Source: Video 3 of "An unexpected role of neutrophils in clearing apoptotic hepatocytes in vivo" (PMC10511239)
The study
The authors ask which phagocytes deal with dying liver cells, and how, using human and mouse liver tissue, imaging in living mice, and co-cultures of neutrophils with liver cells in a dish.

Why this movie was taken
It follows one human neutrophil (green, marked by a white arrow) and one hepatocyte made apoptotic (red) live in culture. Apoptosis was induced with puromycin. The colours are probably membrane dyes (PKH67 green, PKH26 red), but the caption does not name them. The text cites the movie alongside primary human hepatocytes; the caption does not say whether this cell is primary or from the NCTC liver line. The file has a time-lapse recorded over 60 min, followed by 3D reconstructions for 20 and 60 min. In some views the neutrophil is digitally extracted with IMARIS software and shown alone, so that its dye content can be inspected. These views are not successive time points. The first frame has a 10 µm scale bar; the scale changes between views. The frame interval is not stated.

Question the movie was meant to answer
How does the neutrophil interact with the apoptotic hepatocyte over time, where does it lie relative to that cell, and does its dye content change?

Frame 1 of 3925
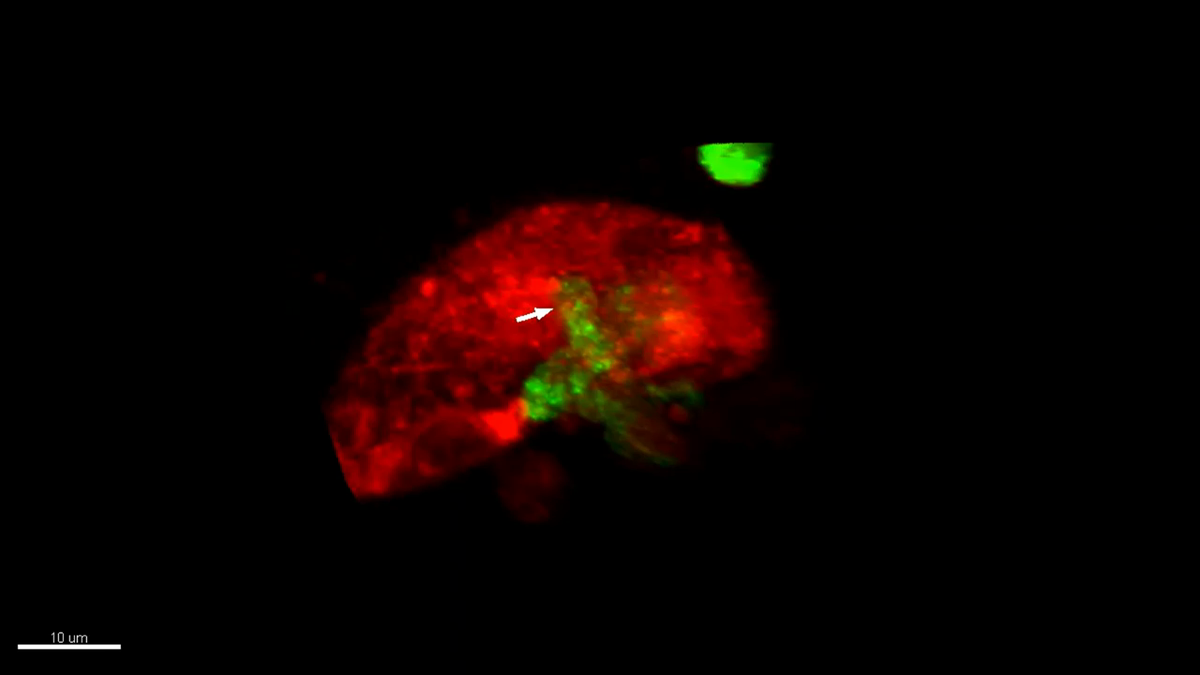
An apoptotic hepatocyte is being engaged by human neutrophils. Puromycin blocks protein synthesis and drives the hepatocyte into apoptosis; dying cells generally expose "eat-me" signals such as phosphatidylserine, which phagocytes recognise before engulfing the corpse (efferocytosis). Macrophages usually do this in liver. The size mismatch makes a neutrophil an interesting candidate: the hepatocyte spans roughly 40 µm here, whereas a rounded neutrophil is about 10 µm, so it could hardly swallow this corpse whole. It would have to take it piecemeal or enter it. Each cell carries its own dye, probably a membrane dye, so hepatocyte dye inside the neutrophil would suggest uptake of hepatocyte material.

Contact is already established. The marked neutrophil reaches as a narrow column from the hepatocyte's margin well into its outline, as expected of a polarised, deforming cell. Its base merges with an irregular mass at the margin, probably other neutrophils pressed against it. A dimmer, rounded neutrophil, about 9 µm across, overlaps the hepatocyte's far end, and a brightly labelled one, cut off by the edge of the imaged volume, is not engaged with the target. The hepatocyte remains one large body with patchy dye; a faint rounded piece beside it may be an apoptotic bleb. The two dyes mix along parts of the neutrophils, but overlap through depth could produce this, so neither burrowing nor uptake is established yet.

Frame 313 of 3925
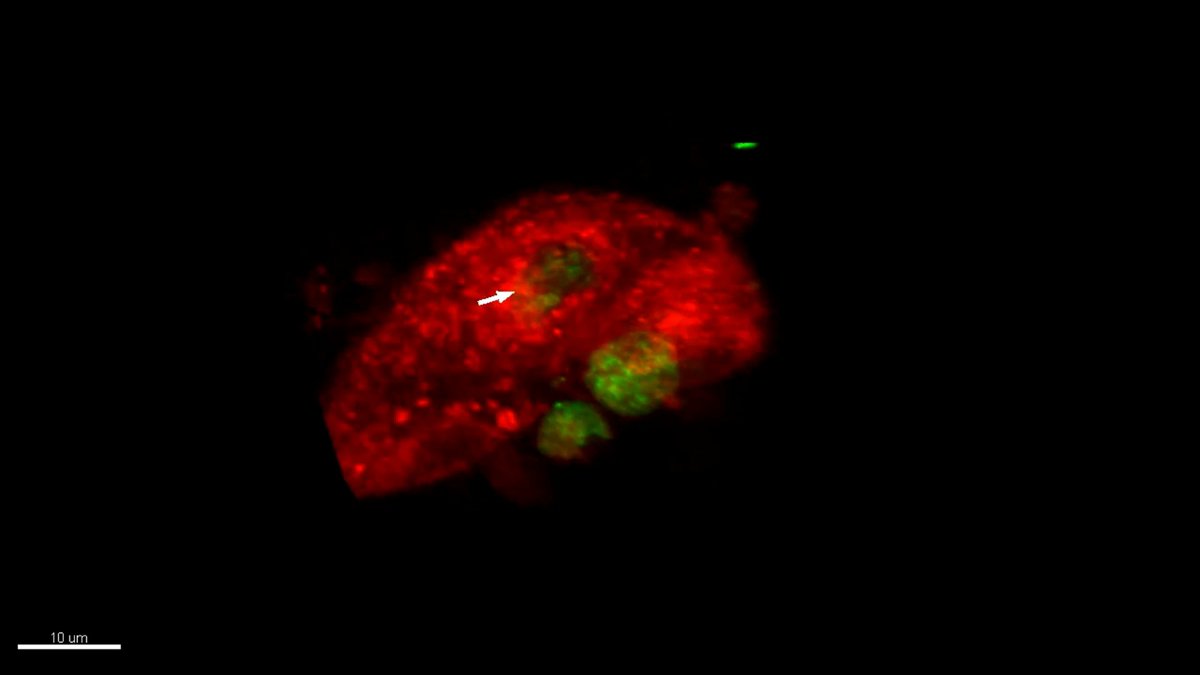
The marked neutrophil pulls its body inside the hepatocyte's outline, as expected of a cell burrowing into its target, which is how the authors label this sequence. It first reaches inward from the margin as a column, then shortens, rounds up to about 7 µm, separates from the irregular neutrophils at the margin and moves a further 4–5 µm inward. Late on it pushes out a second lobe, overlaid by hepatocyte dye, and ends bean-shaped, roughly 9 by 4 µm, with one side indented. Probably actomyosin contraction draws the rear in and protrusion extends the new lobe, while the hepatocyte yields around it. After it rounds up, its own dye falls to less than half, while hepatocyte dye increasingly borders it; the rounded neutrophil at the margin dims less. Sinking under hepatocyte material could explain this, but bleaching or dye loss could add to it, and a projection cannot prove enclosure or uptake.

The neutrophil at the hepatocyte's far end gathers intensely bright spots of its own dye, slides toward the margin and is gone by the last frames. It is still visible when both rounded neutrophils are at the margin, so it is probably neither of them and has left or moved out of the imaged depth. The hepatocyte stays in one piece, though its dye becomes slightly more punctate.

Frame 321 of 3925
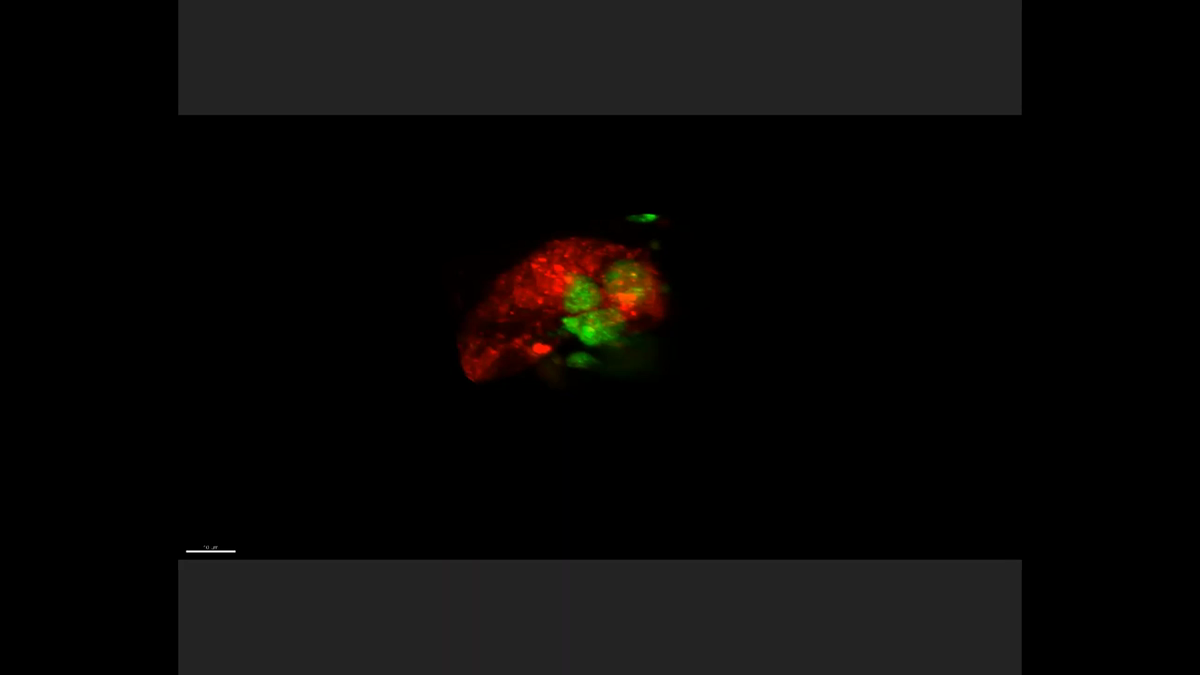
The movie has stepped back to the 20 min reconstruction, so the changes since the last frame are not something the cells just did. The arrangement closely matches an earlier moment of the time-lapse: the neutrophil overlapping the hepatocyte's far end, gone by the end, is back, and the central neutrophil is bright again. That brightness is therefore not recovery of lost dye.

At this stage several neutrophils engage one corpse. The central one sits where the arrow marked the cell at the matching moment, so it is very probably the marked cell. It is already compact, about 7 µm across, and lies within the hepatocyte's outline. A narrow dark gap separates it from an irregular, lobed neutrophil at the margin, which supports reading them as distinct cells. Its own dye still dominates, with hepatocyte dye bordering one side, as expected if it is indenting or only partly entering the target. The far-end neutrophil is speckled with mixed signal, which could be uptake, membrane transfer or overlap. A single viewpoint cannot separate these; rotation could.

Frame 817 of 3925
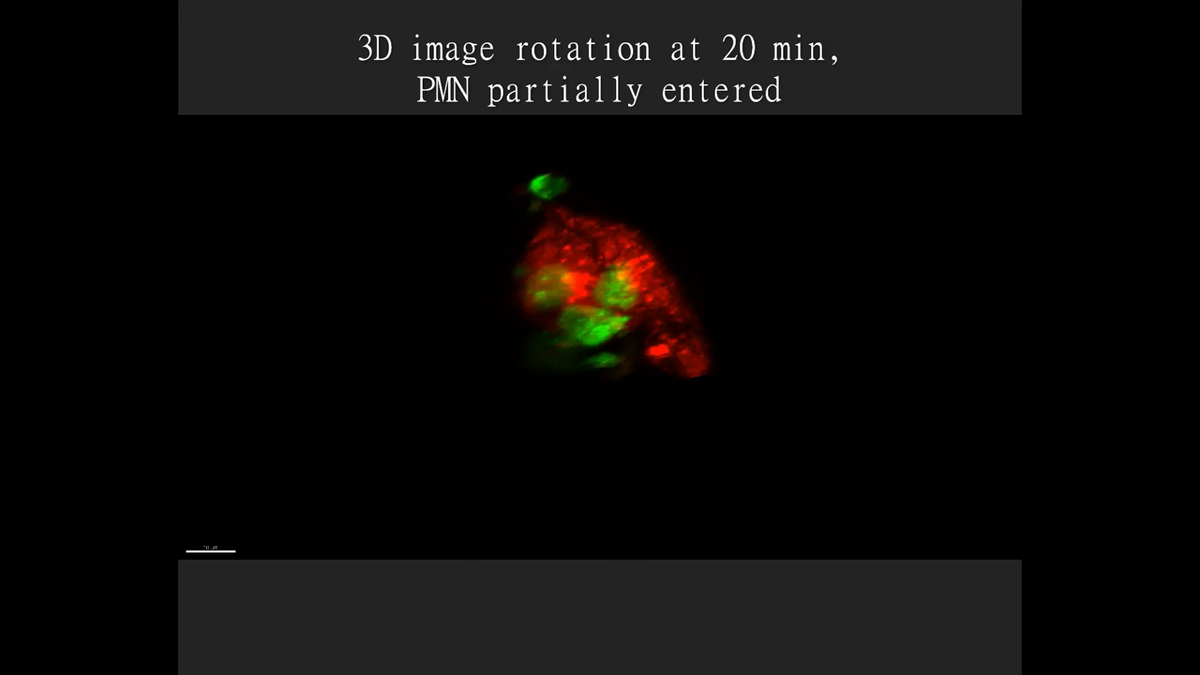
At 20 min the marked neutrophil has probably lodged partway into the hepatocyte while its neighbours remain outside. All of this is one moment seen from different angles, as the caption now confirms, so nothing has moved. Edge-on, the central neutrophil still lies within the hepatocyte's signal and the two dyes mix there, and from other angles hepatocyte dye flanks it on both sides. That persistence fits a cell pressing into or entering its target, and the authors call it partially entered. A deep surface pocket would look similar, and blended rendering cannot show whether membrane has closed around it.

The far-end neutrophil, in contrast, swings clear of the hepatocyte with a dark gap between them and carries mainly its own dye. I suggested uptake as one reading of its mixed signal; overlap through depth explains most of it. The irregular neutrophil rests against the margin, largely outside. Straight cut faces show that the hepatocyte extends beyond the imaged volume, so enclosure cannot be checked on every side.

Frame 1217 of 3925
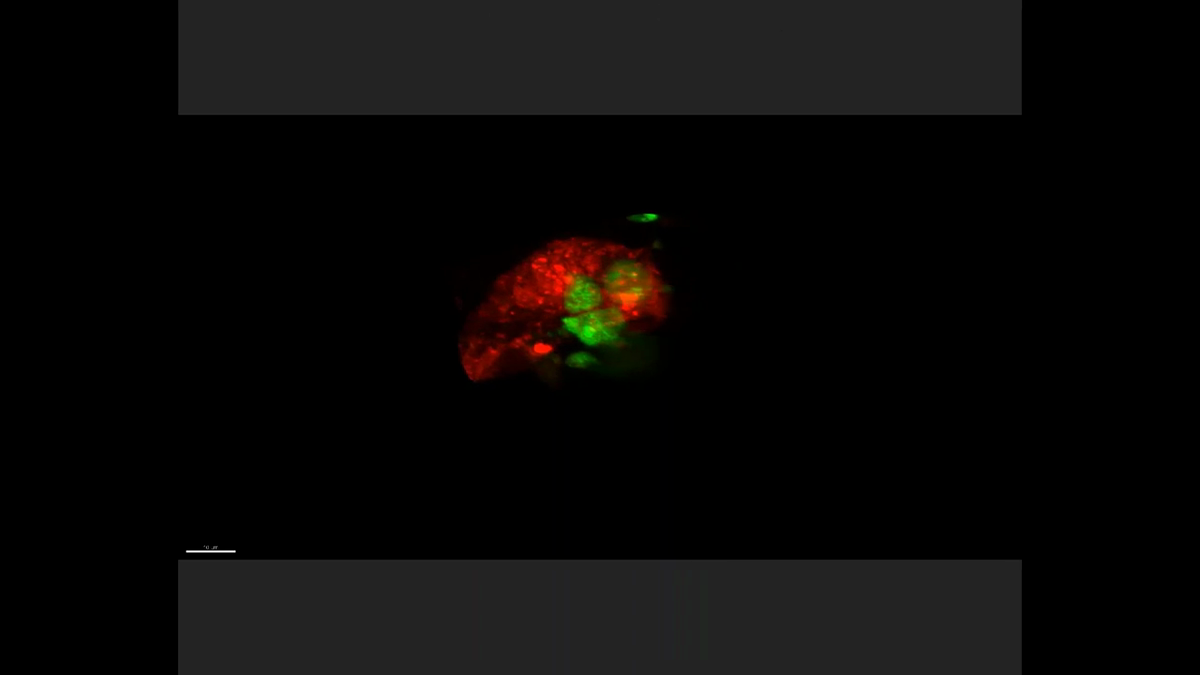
At 20 min the central neutrophil probably sits in a pocket of the hepatocyte that may still be open on one side. The viewpoint keeps turning around this one moment, so no cell has moved. Seen edge-on, this neutrophil stays within the hepatocyte's thickness, close to its flat face. From other angles it lies between two regions of hepatocyte dye, yet its own dye dominates, so little hepatocyte material seems to cover it there. That fits partial entry, but the flat face could be the limit of the imaged volume, leaving any membrane beyond it unseen.

The neutrophil I placed at the far end is a useful control. It stands well clear edge-on, carrying almost only its own dye, then looks mixed again once it lines up with the hepatocyte. Mixed colour alone is therefore poor evidence of uptake, including for the central cell.

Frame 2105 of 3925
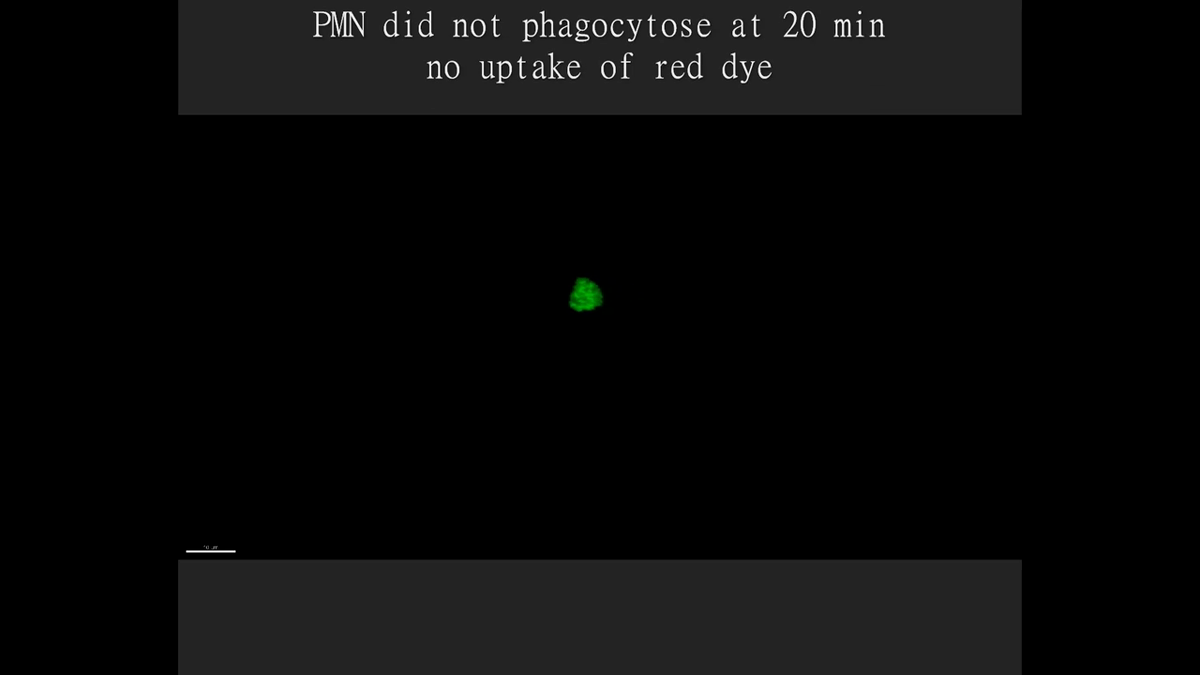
At 20 min the central neutrophil shows no detectable hepatocyte material when viewed alone, although it is pressed against or into the hepatocyte. The authors have cut this neutrophil out digitally, and its position, size and outline match the central cell. It is turned to show different sides of the same moment, so its changing outline is not crawling. From every side shown it carries only its own granular dye. Nibbled membrane (trogocytosis) or engulfed fragments would probably appear as hepatocyte-dye spots, and none are visible, which fits overlap as the source of the earlier mixed signal.

Invasion may therefore begin before feeding, as a mechanical step. The cell is compact, about 7–8 µm across its broad face but nearer 5 µm side-on. That flattening could reflect squeezing against the hepatocyte, or the segmentation and limits of the imaged volume.

The authors' label states no uptake, but even the rim that touches the hepatocyte shows none of its dye. The cut-out was therefore either trimmed tightly inside the contact or made without the hepatocyte channel, and in the second case it could not reveal uptake at all.

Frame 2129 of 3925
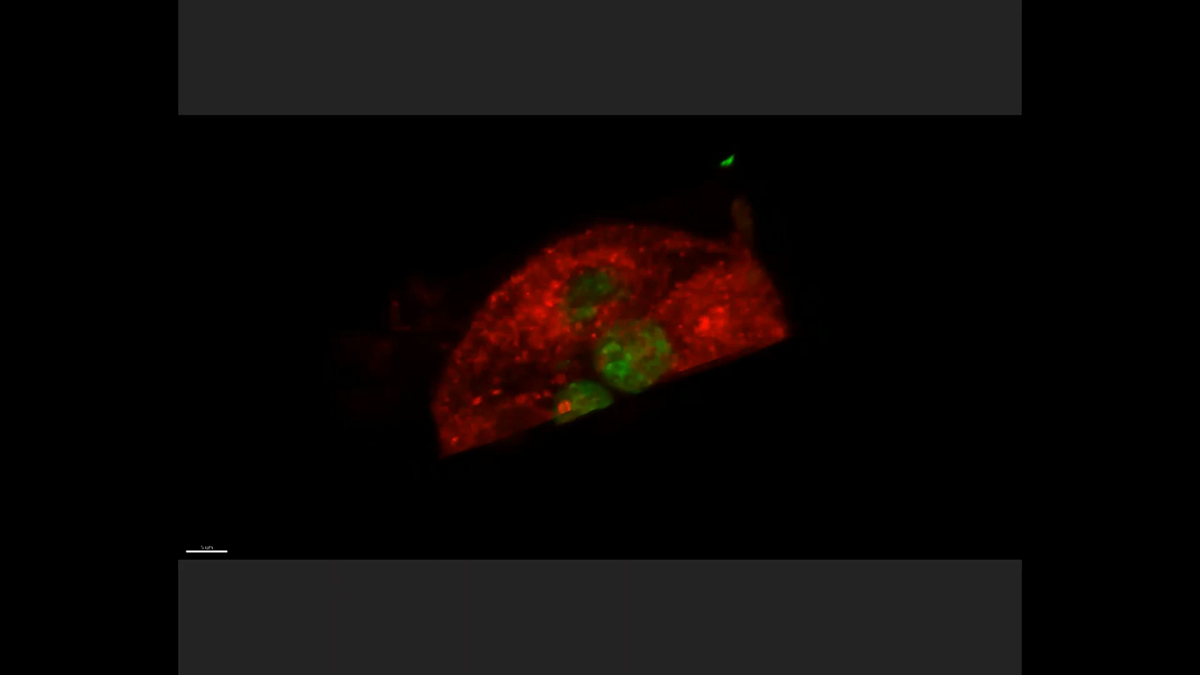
The movie has probably jumped to the 60 min reconstruction, where the marked neutrophil appears to lie deep within the hepatocyte. No time label confirms this, but the layout matches the end of the time-lapse: the far-end neutrophil is gone and two rounded neutrophils sit near the hepatocyte's cut edge. The inner neutrophil, probably the marked one, is now dim and patchy, with hepatocyte dye on every visible side, unlike the cell at 20 min whose own dye dominated. Hepatocyte material has therefore probably come to cover it, as expected if the target's membrane folds around a cell pushing inward. Dye loss, bleaching or display settings could also dim it, and one viewpoint cannot show enclosure.

The neutrophil cut off by the volume edge carries a compact, bright spot of hepatocyte dye. This could be an ingested fragment, but hepatocyte material above or below would look the same. The hepatocyte remains one large body, so the neutrophils have not visibly broken it up.

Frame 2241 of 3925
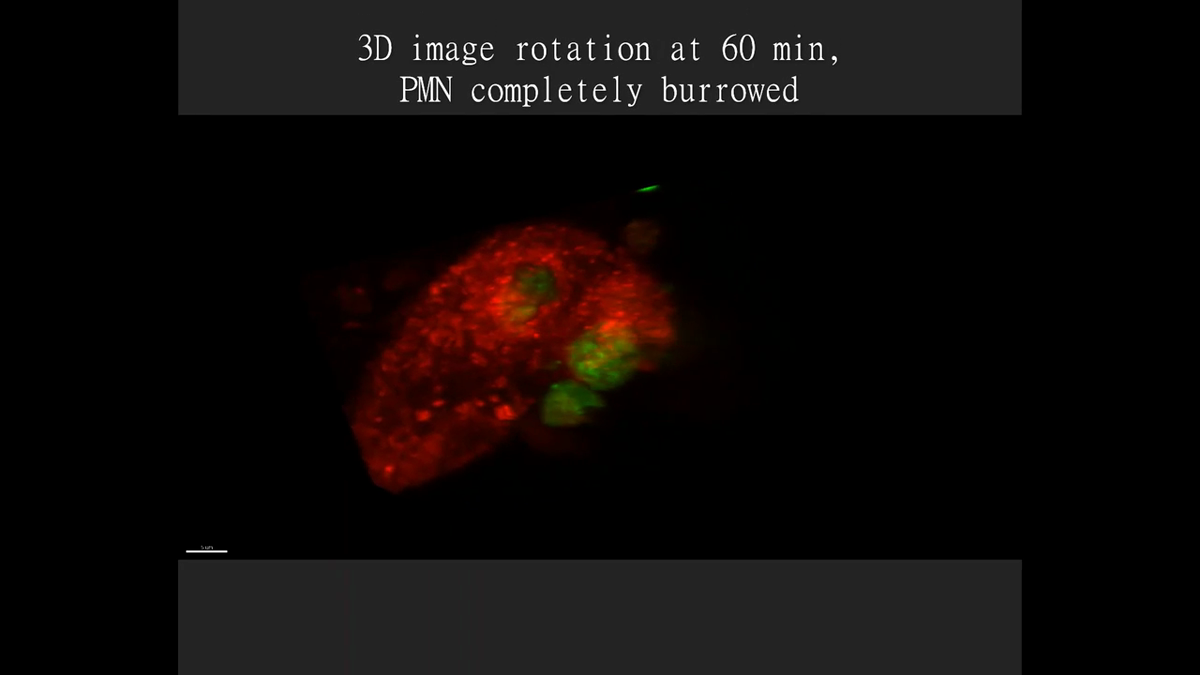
At 60 min the inner neutrophil probably lies enclosed by the hepatocyte, and the authors now label this view "completely burrowed", confirming the time point I inferred. The view is tilting around one fixed moment, so no cell has moved. The neutrophil keeps hepatocyte dye on every visible side as it turns, and its lower part becomes increasingly overlaid by it, as expected if hepatocyte material lies in front of as well as around it. Its upper part still shows its own dim dye. A deep pocket open on an unseen side remains possible until an edge-on view.

The tilt weakens one of my earlier suggestions: the bright spot of hepatocyte dye separates from the neutrophil at the volume edge and lies beside it, so it is probably not an ingested fragment. The larger marginal neutrophil, in contrast, becomes more mixed as it lines up with the hepatocyte's end, again probably overlap. Proximity to the corpse therefore does not by itself show feeding, and the inner cell's dye content remains to be tested.

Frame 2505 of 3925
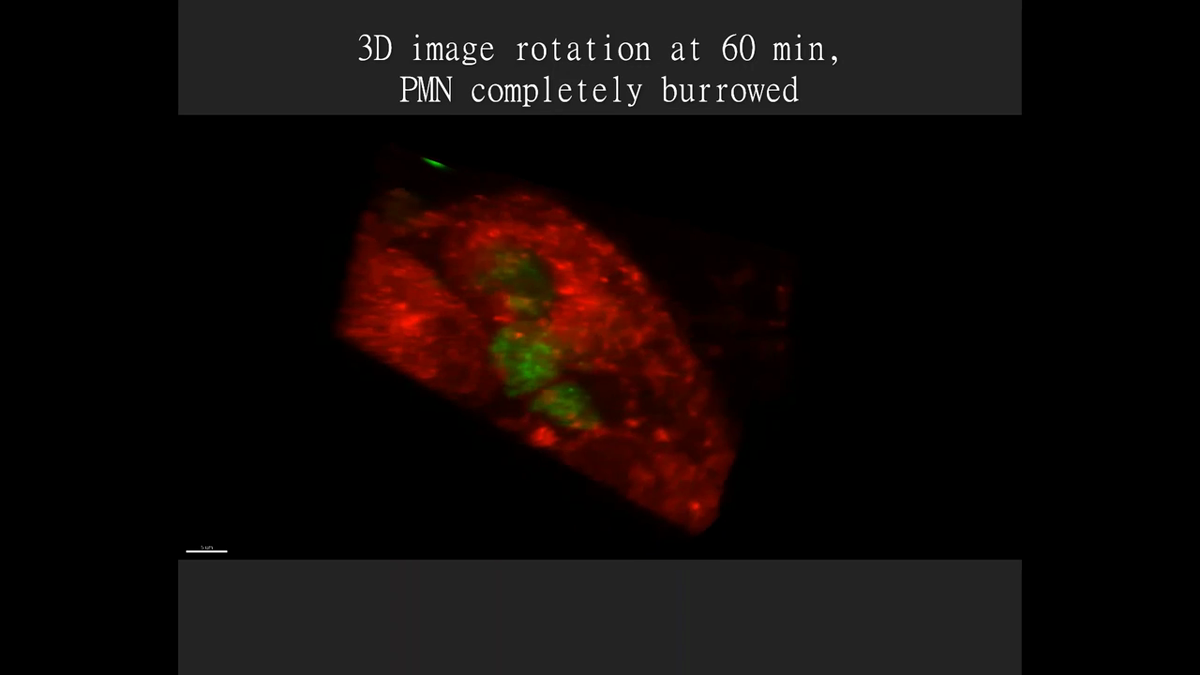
At 60 min the inner neutrophil lies within the hepatocyte's depth, which makes burrowing more likely than simple overlap. The reconstruction has turned through an edge-on view, so no cell has moved. Edge-on, this neutrophil is centred only about 4–5 µm from the hepatocyte's flat face but has hepatocyte dye on both sides, whereas the two marginal neutrophils bulge out from the opposite side, touching it but largely outside. Its distance from that face is about the same as at 20 min, so it has not visibly sunk deeper along this axis; the advance since then is mainly sideways, away from the margin. The marginal cells later appear surrounded as well, but only because they line up with the hepatocyte. Blur along the depth axis could fill in a thin cover, so a sealed membrane remains unproven.

From this side a dark cleft divides the hepatocyte signal, which weakens my description of one unbroken body: it could be a fold, a lobe or a second cell. The inner neutrophil lies beside this cleft and shows a dim main part and a smaller mixed spot. The spot is probably the second lobe it pushed out during the time-lapse, overlaid by hepatocyte dye, rather than an ingested fragment. Entry along a fold is possible.

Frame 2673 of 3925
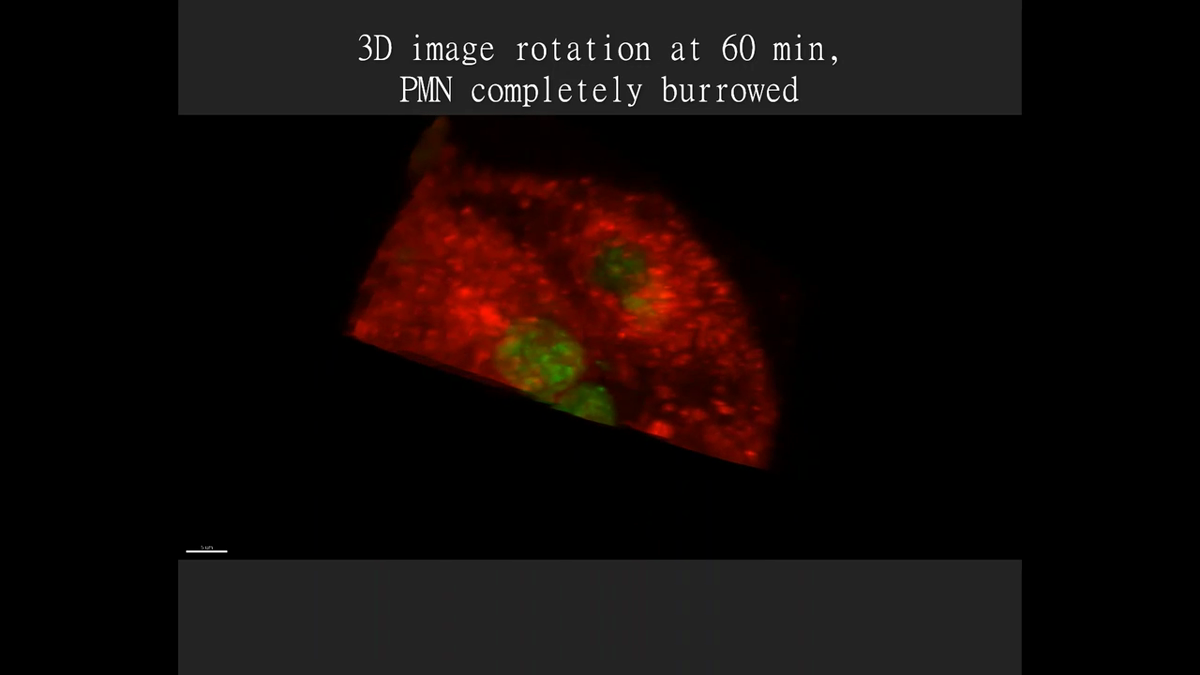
At 60 min the inner neutrophil probably occupies a cavity within the hepatocyte, displacing dyed hepatocyte material rather than mixing with it. The reconstruction is still turning, so no cell has moved. Its dim main part sits in a rounded gap rimmed by hepatocyte dye, and separates from the two marginal neutrophils, which had lined up close to it. Little hepatocyte dye overlies that part from this side, so any cover here is thin or absent. "Completely burrowed" is the authors' reading; these angles do not prove closure.

The inner cell remains dim from this side, while the marginal neutrophils stay bright. This weakens uniform bleaching or display settings as explanations, and suggests that shielding by hepatocyte material is not the only cause. Dye loss or dilution inside the target is possible, though depth could also matter. The smaller mixed spot stays beside its main part as the view turns, as expected of the lobe the neutrophil pushed out earlier, but overlap could still supply the hepatocyte dye seen there.

